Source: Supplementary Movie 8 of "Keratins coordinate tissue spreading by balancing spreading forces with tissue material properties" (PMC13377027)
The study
The authors film zebrafish embryos during epiboly, when the enveloping cell layer (EVL), a thin surface epithelium, spreads over the large yolk cell, and test what keratin intermediate filaments do in this process.

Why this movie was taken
It is the specificity test of the keratin 8 knockdown. Three embryos are shown side by side, as labelled: control morpholino (left), keratin 8 morpholino (middle), and rescue (right), in which the keratin 8 morpholino is co-injected with keratin 8 mRNA altered so that the morpholino does not recognise it. Injections are at the one-cell stage. The top row (green) shows keratin, most likely Krt18-GFP; the bottom row (red-yellow) is most likely Utrophin-mCherry, marking actin and cell outlines. The movie caption does not name the reporters. Images are probably maximum projections of living embryos. 13 frames; the printed clock runs from 04:30:00 to 10:09:39, apparently hours post fertilisation, about 28 min per frame. Scale bars are drawn, but their length is not stated.

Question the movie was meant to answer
How do the keratin signal in the EVL and the spreading of the EVL compare over time among the control, keratin 8 morpholino and rescue embryos?

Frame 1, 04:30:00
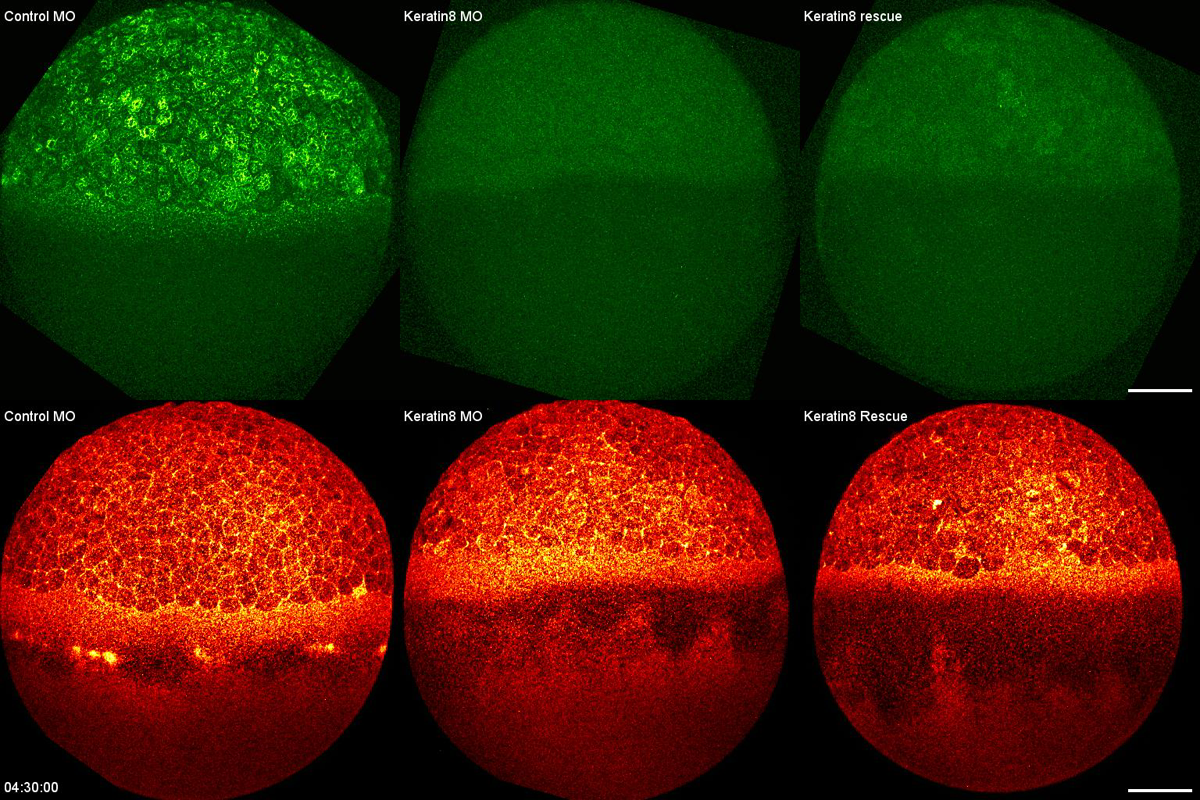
Epiboly is already under way: a one-cell-thick EVL spreads over the yolk cell and must close at the vegetal pole. In other work, tight junctions tie the EVL margin to the yolk syncytial layer (YSL), whose contractile actomyosin band pulls the margin vegetally. Keratin filaments probably help EVL cells bear and transmit that tension. They assemble from type I/type II pairs, so Krt18-GFP lacking its partner Keratin 8 should fail to polymerise and may be degraded; the GFP then reports the network as well as the protein.

In the control, many EVL cells already contain keratin in rings, which in the study's higher-magnification control movie are filament cages, probably around nuclei. Signal is uneven from cell to cell, and keratin puncta lie in the yolk cell just beyond the margin. The morphant shows only a diffuse haze over the blastoderm, consistent with effective knockdown. The rescue has faint signal in a few cell clusters, so restoration is weak and mosaic so far.

Utrophin outlines a continuous EVL in all three, most clearly in the control, with an actin-rich zone beyond the margin, probably YSL. The control margin is already just past the equator, about 54% of the way down the embryo; the rescue's is at 42% and the morphant's at 38%. One frame cannot separate delay from differences in staging or tilt, so each margin's later advance matters more.

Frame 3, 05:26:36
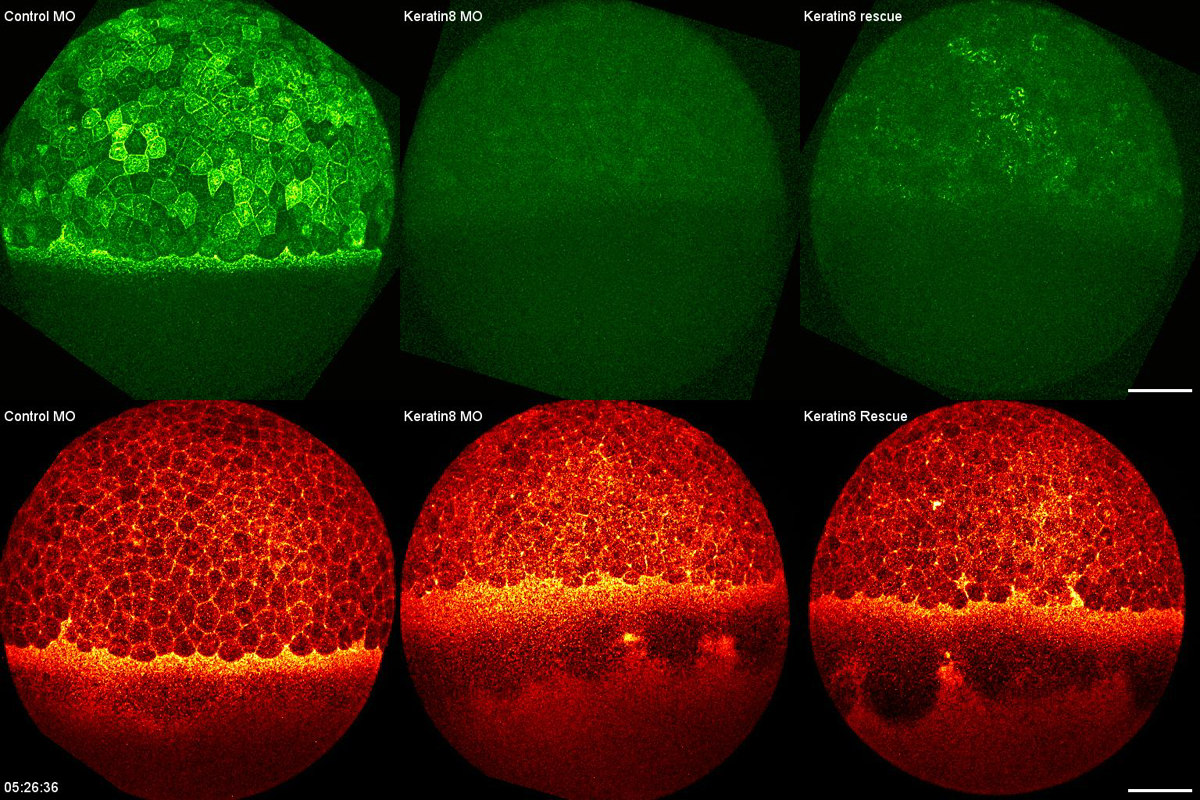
The control EVL is building its keratin network as it spreads. The rings and patches of Krt18-GFP have grown into cell-wide networks with bright cell borders, although some cells stay dim, including one encircled by bright neighbours. Keratin has also concentrated from scattered puncta into a dense band in the yolk cell against the margin, probably within the YSL. Utrophin's actin-rich zone there narrows too, consistent with YSL contraction. Keratin is therefore well placed to share load on both sides of that attachment.

The control margin is now well past the equator, having advanced nearly twice as far as the morphant's. The morphant EVL still moves and stays continuous, so losing keratin seems to slow spreading rather than block it. Its Krt18-GFP remains an almost unchanged faint haze, as expected without a pairing partner.

The rescue's keratin brightens into clumps in scattered cells, without continuous networks. Its margin advances an intermediate distance, a possible partial rescue, but from one embryo per condition. The unequal advance fits slower spreading after knockdown, but margins may also move at different speeds at different latitudes, so the starting positions could contribute.

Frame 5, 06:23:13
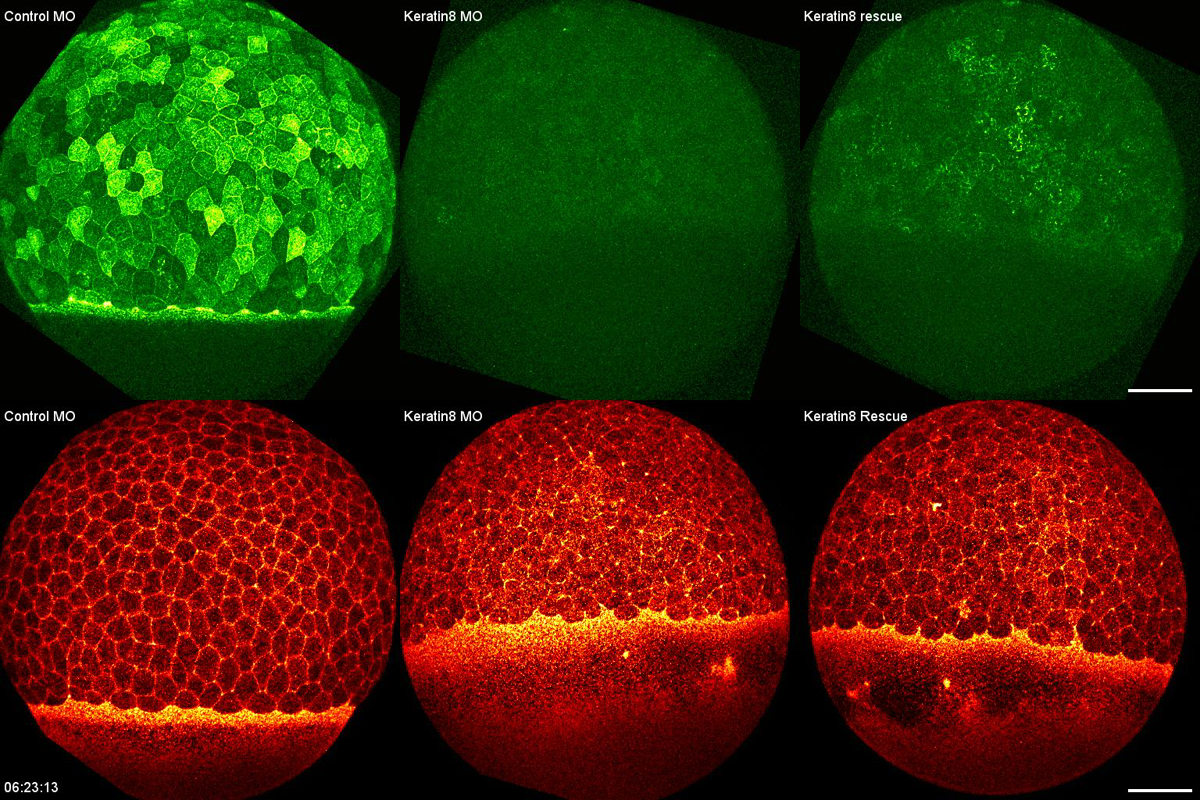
The control EVL keeps strengthening its keratin network while tension pulls it over the lower half of the yolk cell. Krt18-GFP brightens across most cells, though unevenly. The dim cell ringed by bright neighbours appears to divide along the animal-vegetal axis: Utrophin condenses within it at 05:26, then two dim cells lie in line and the bright ring opens on its animal side. In other work EVL divisions favour this axis and relieve stress (PMC8034978). The bright cells otherwise keep together. Cells behind the margin lengthen toward it, and the keratin and actin bands in the yolk cell stay narrow beside a straighter margin, consistent with continuing YSL contraction.

The morphant margin only now passes the equator, advancing about two-thirds as far as the control's in projection. Its actin zone is broader than the control's at this moment, but about as broad as the control's was when its margin lay here at 04:30. It therefore reads as an earlier stage at least as well as a disturbed ring. Krt18-GFP remains near background.

The rescue's keratin appears in more cells, some near the margin, but still as clumps. Its margin advances no further than the morphant's over this interval, though it stays ahead, and further on one side, which embryo rotation could explain.

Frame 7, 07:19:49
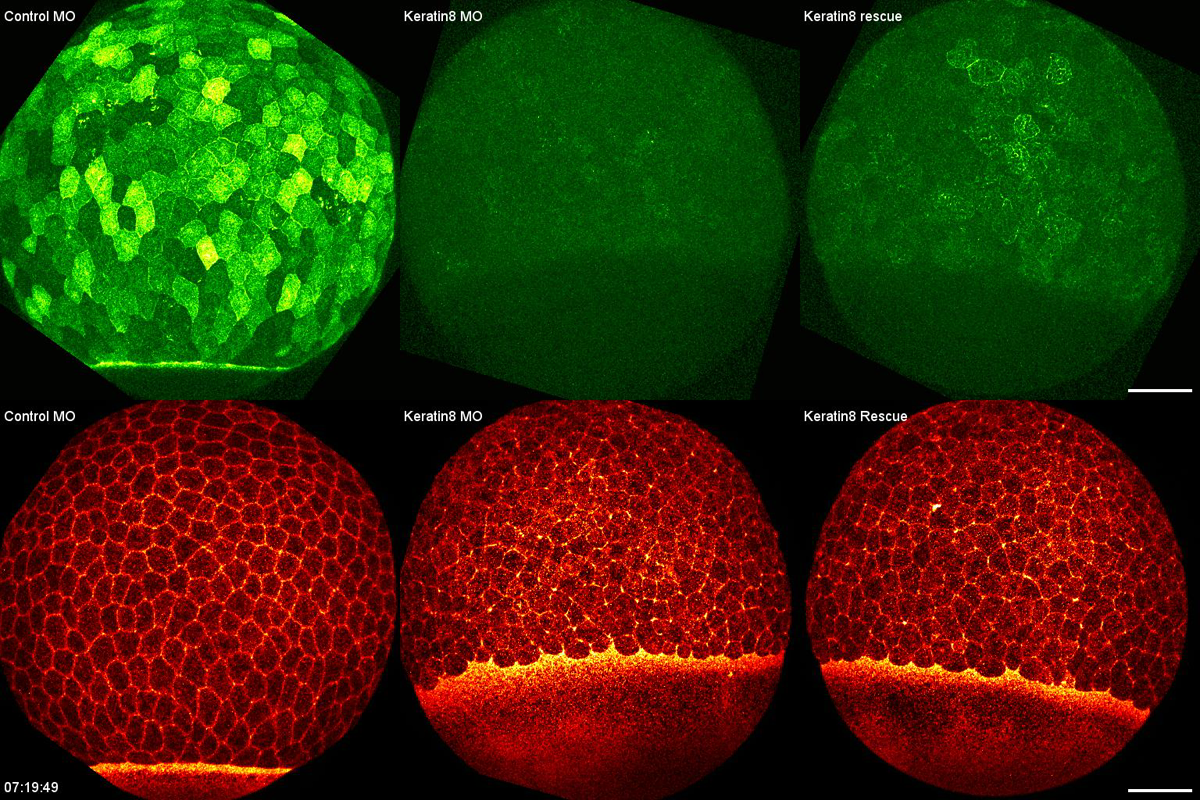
The control EVL is nearing closure. Its margin has passed well beyond the widest part of the yolk cell and now rings a small vegetal cap, so the keratin and actin bands have narrowed along a smooth, shortening edge, as expected if a contracting YSL ring draws it closed. Cells behind the margin stretch along the pull, to about 1.6 times their width. The bright cells beside the dim pair also elongate but stay together. Keratin rings and borders blend into a more even, cell-filling signal as the network probably becomes denser. Some dim control cells contain bright keratin granules; in one cluster these date from around 05:26-05:54 in cells that have not divided, so they are perhaps locally remodelled filaments.

The morphant margin advances about two-thirds as far in projection, which underestimates the gap because the control's path curves out of view. Its margin is scalloped beside an actin zone that is no broader than the control's at the same position at 05:26, and the scallops are only somewhat deeper. An earlier stage of ring contraction therefore explains most of the difference. Keratin remains near background, with a few faint specks.

In the rescue, the clumps give way to meshworks and outlines within individual cells, suggesting that supplied Keratin 8 restores filament assembly, though mosaically. Its margin is still scalloped and moves no faster than the morphant's, so no mechanical rescue is evident in this interval.

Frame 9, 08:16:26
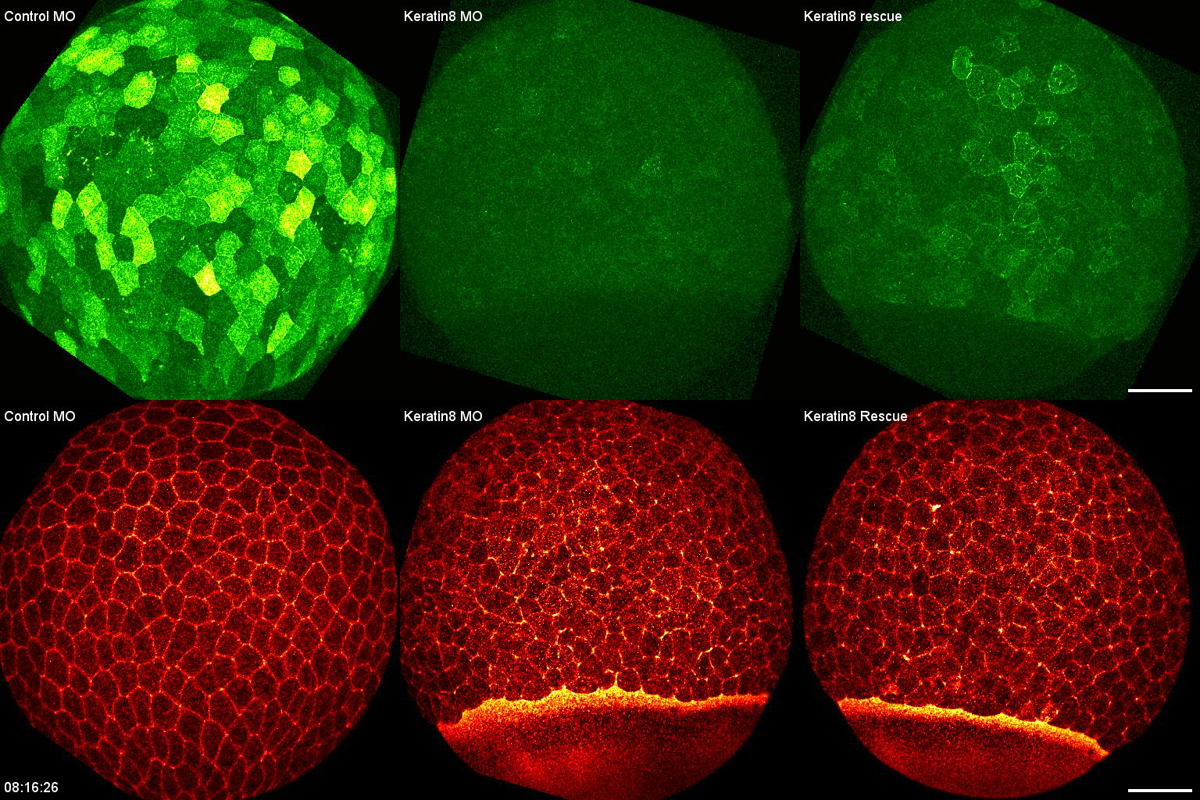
The control EVL has now covered the visible yolk cell. Its margin, with the keratin and actin bands, has passed onto the vegetal surface, so actual closure cannot be seen. Its cells nearest that pole remain elongated, though less than at 07:19 (about 1.3 times their width), and the bright group beside the dim pair is still together, so late spreading here seems to rely mainly on cell shape change.

The morphant and rescue margins keep moving and enter the lower third by similar distances, so the rescue shows no clear speed advantage here. In both, the actin zone narrows and the scallops flatten, more completely in the rescue, whose margin is also further along. The YSL ring therefore probably still contracts and evens out tension with little keratin, which favours scalloping partly reflecting a delayed stage.

Rescue keratin now outlines a few cells sharply, probably as border-associated networks, but many neighbours stay dim and no control-like band forms at the margin. That patchiness may limit mechanical rescue. The morphant keeps only faint specks.

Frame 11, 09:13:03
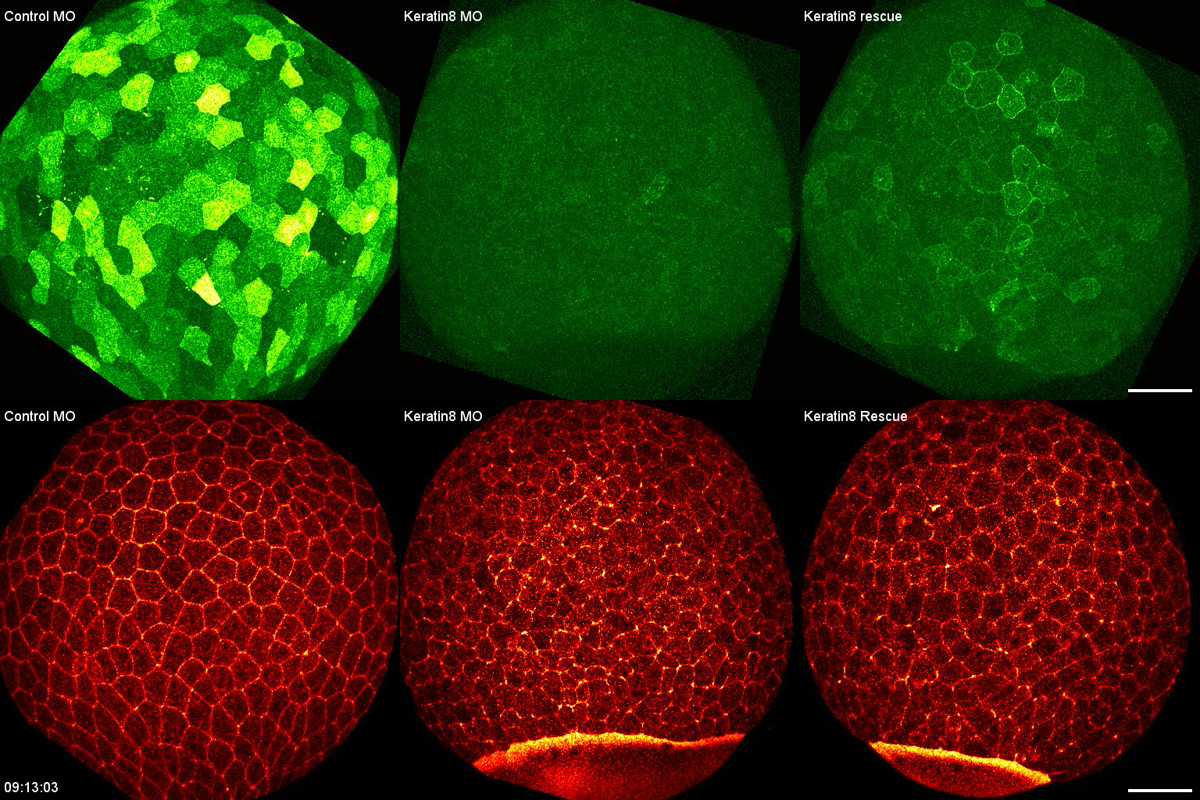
The delayed embryos are now drawing their EVL margins in toward the vegetal pole. The rescue's exposed yolk opening shrinks by about a third in projected width, against roughly a fifth in the morphant, yet both margins advance almost the same distance. An opening nearer the pole narrows faster for the same advance, and the rescue's lead of roughly half an hour to three-quarters has hardly changed since 05:26. The faster narrowing is therefore no evidence of mechanical rescue. In both, the Utrophin-rich zone keeps narrowing and the morphant's scallops flatten further, supporting continued YSL ring contraction with little EVL keratin.

In the rescue, keratin outlines more cells, including some nearer the margin. The sheet remains mosaic, so a few networks probably reinforce it only locally. One morphant cell now shows faint keratin that was not evident at 05:26, possibly as the knockdown weakens; in the study's type II keratin knockdown movie, signal also returns over several hours.

The control EVL retains strong, uneven keratin, and its margin remains out of view. A few of its cells appear to begin dividing, with small, newly rounded Utrophin outlines and a bright cell pinched to a narrow neck. Utrophin is more broken and punctate at junctions in both delayed embryos than in the control's smooth outlines. It may reflect stage or projected deeper cells as much as altered tension.

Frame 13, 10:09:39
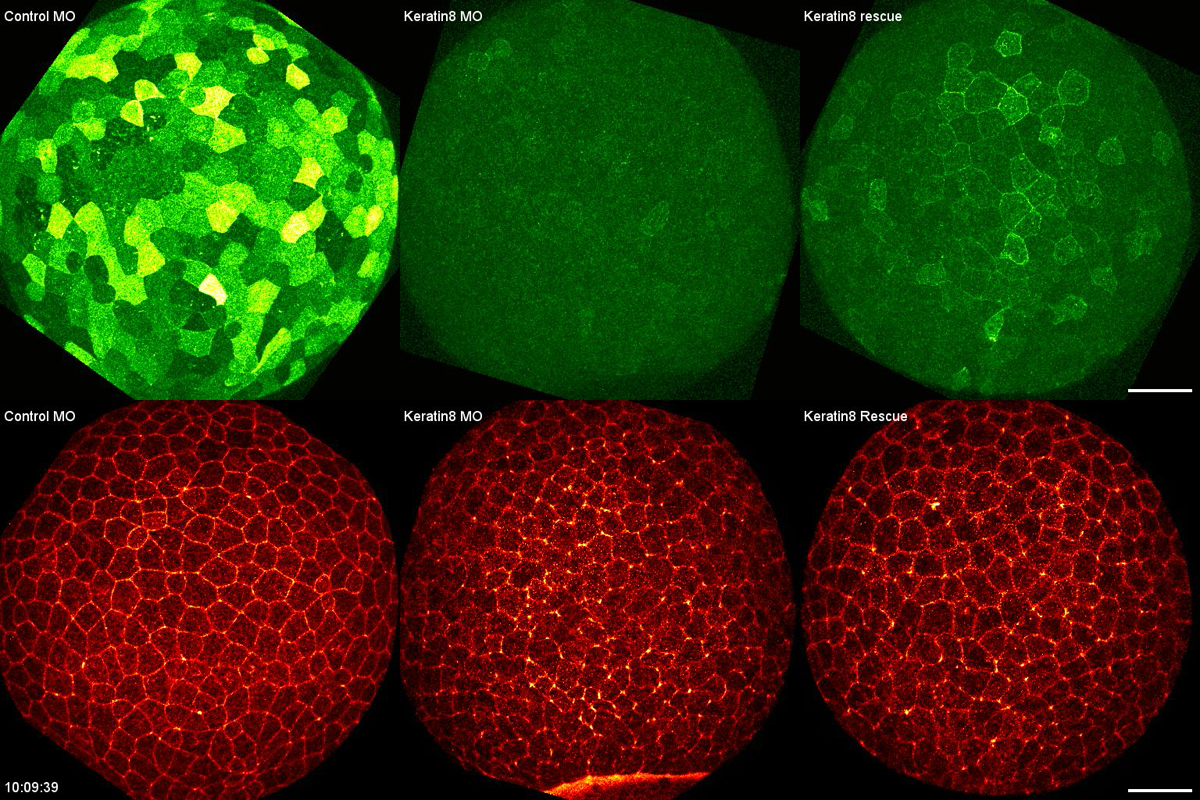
The rescue EVL has now carried its margin out of view, leaving the morphant still visibly open. The morphant's exposed yolk narrows by about 40% in projection behind a smoother actin-rich edge, so YSL contraction probably continues despite near-background keratin. The order (control out of view by 08:16, rescue by 10:09, morphant last) repeats the order of starting positions. The rescue kept its early lead without widening it, so this order alone does not show that supplied Keratin 8 sped up spreading. Rescue keratin still only outlines scattered cells, so full mechanical restoration would not be expected.

In the control, several cells appear to divide across the sheet. Bright cells toward the animal side become bilobed at 09:41, then paired cells joined at a narrow contact, while dim cells beside the bright group and nearer the vegetal side round up or become small, freshly outlined pairs. Oriented divisions relieve EVL stress during spreading in other work (PMC8034978); these come after the margin has left view, so they probably serve the closed or closing sheet. Keratin granules persist in nearby dim cells. Dividing mouse embryo cells can form granules reversibly (PMC4355630), but the earlier granule-bearing cells kept ordinary outlines for about two hours without dividing, so mitosis explains them poorly. Control cells nearer the vegetal side look less elongated, perhaps because pull eases after closure and daughters are rounder.

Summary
During epiboly the EVL spreads over the yolk cell as a continuous sheet. In other work, contractile actomyosin in the YSL pulls its margin vegetally; here Utrophin marks an actin-rich zone there that narrows as each margin advances. In the control, keratin rings and patches at 04:30 become cell-wide networks by 05:26, and yolk-cell puncta condense into a band at the margin. Keratin probably helps carry tension on both sides of this attachment. Control cells lengthen toward the vegetal pole, most at 07:19, and the margin leaves view by 08:16. One ringed dim cell appears to divide between 05:26 and 06:23, and many cells do so from 09:13 to 10:09.

The morphant EVL keeps moving with near-background keratin. Its margin reaches the control's 06:23 level by about 08:45-08:55 and remains open at 10:09. The rescue builds keratin in scattered cells, first as clumps and then as meshworks and outlines from 07:19. Its margin is out of view at 10:09. Keratin may therefore speed spreading rather than permit it.

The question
The movie answers this partly. Keratin signal and margin position rank alike: control first, rescue between, morphant last. Speed does not. The morphant trails the control by about 95-118 min at 04:30 and 150-164 min at 07:19, so most of its lag predates the movie but some is added. The path the control covers from 04:30 to 07:19 (170 min) takes the morphant about 220 min and the rescue about 205-235 min. The rescue's lead over the morphant, roughly 25-50 min, barely changes after 05:26. Delay after knockdown is therefore supported in this embryo, while mechanical rescue during filming is not; a benefit before 04:30 and different staging look the same. Keratin itself is partly restored, mosaically and without a clear margin band. Tilt, one embryo per condition and a reporter the caption does not name limit specificity; no closure is seen.

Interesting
1. Control yolk-cell keratin changes from scattered puncta (04:30) to a marginal band (05:26 onward). Actin flow could gather filaments where load is highest, or they could assemble there. The band is clear, its origin uncertain. Photoconvertible keratin, with and without myosin inhibition, would separate these.

2. Morphant and rescue margins are scalloped beside broad actin zones at 06:23–07:19, then smooth. At the same margin position their actin zones are no broader than the control's, and scallop depth differs little and inconsistently, so delay explains most of this; actin-rich YSL also narrows with progress in other work (PMC8585776). A smaller effect of keratin on tension is not excluded. Laser cuts and myosin imaging at matched percent epiboly would test it.

3. Rescue keratin goes from clumps (06:23) to border outlines (09:13), unlike the control's brighter, cell-filling signal. Limited Keratin 8 might favour assembly at desmosomes, near which keratin networks first form in mouse embryos (PMC4355630). The pattern is fairly clear, the explanation a guess. An mRNA dose series with desmoplakin and Keratin 8 staining would test it.

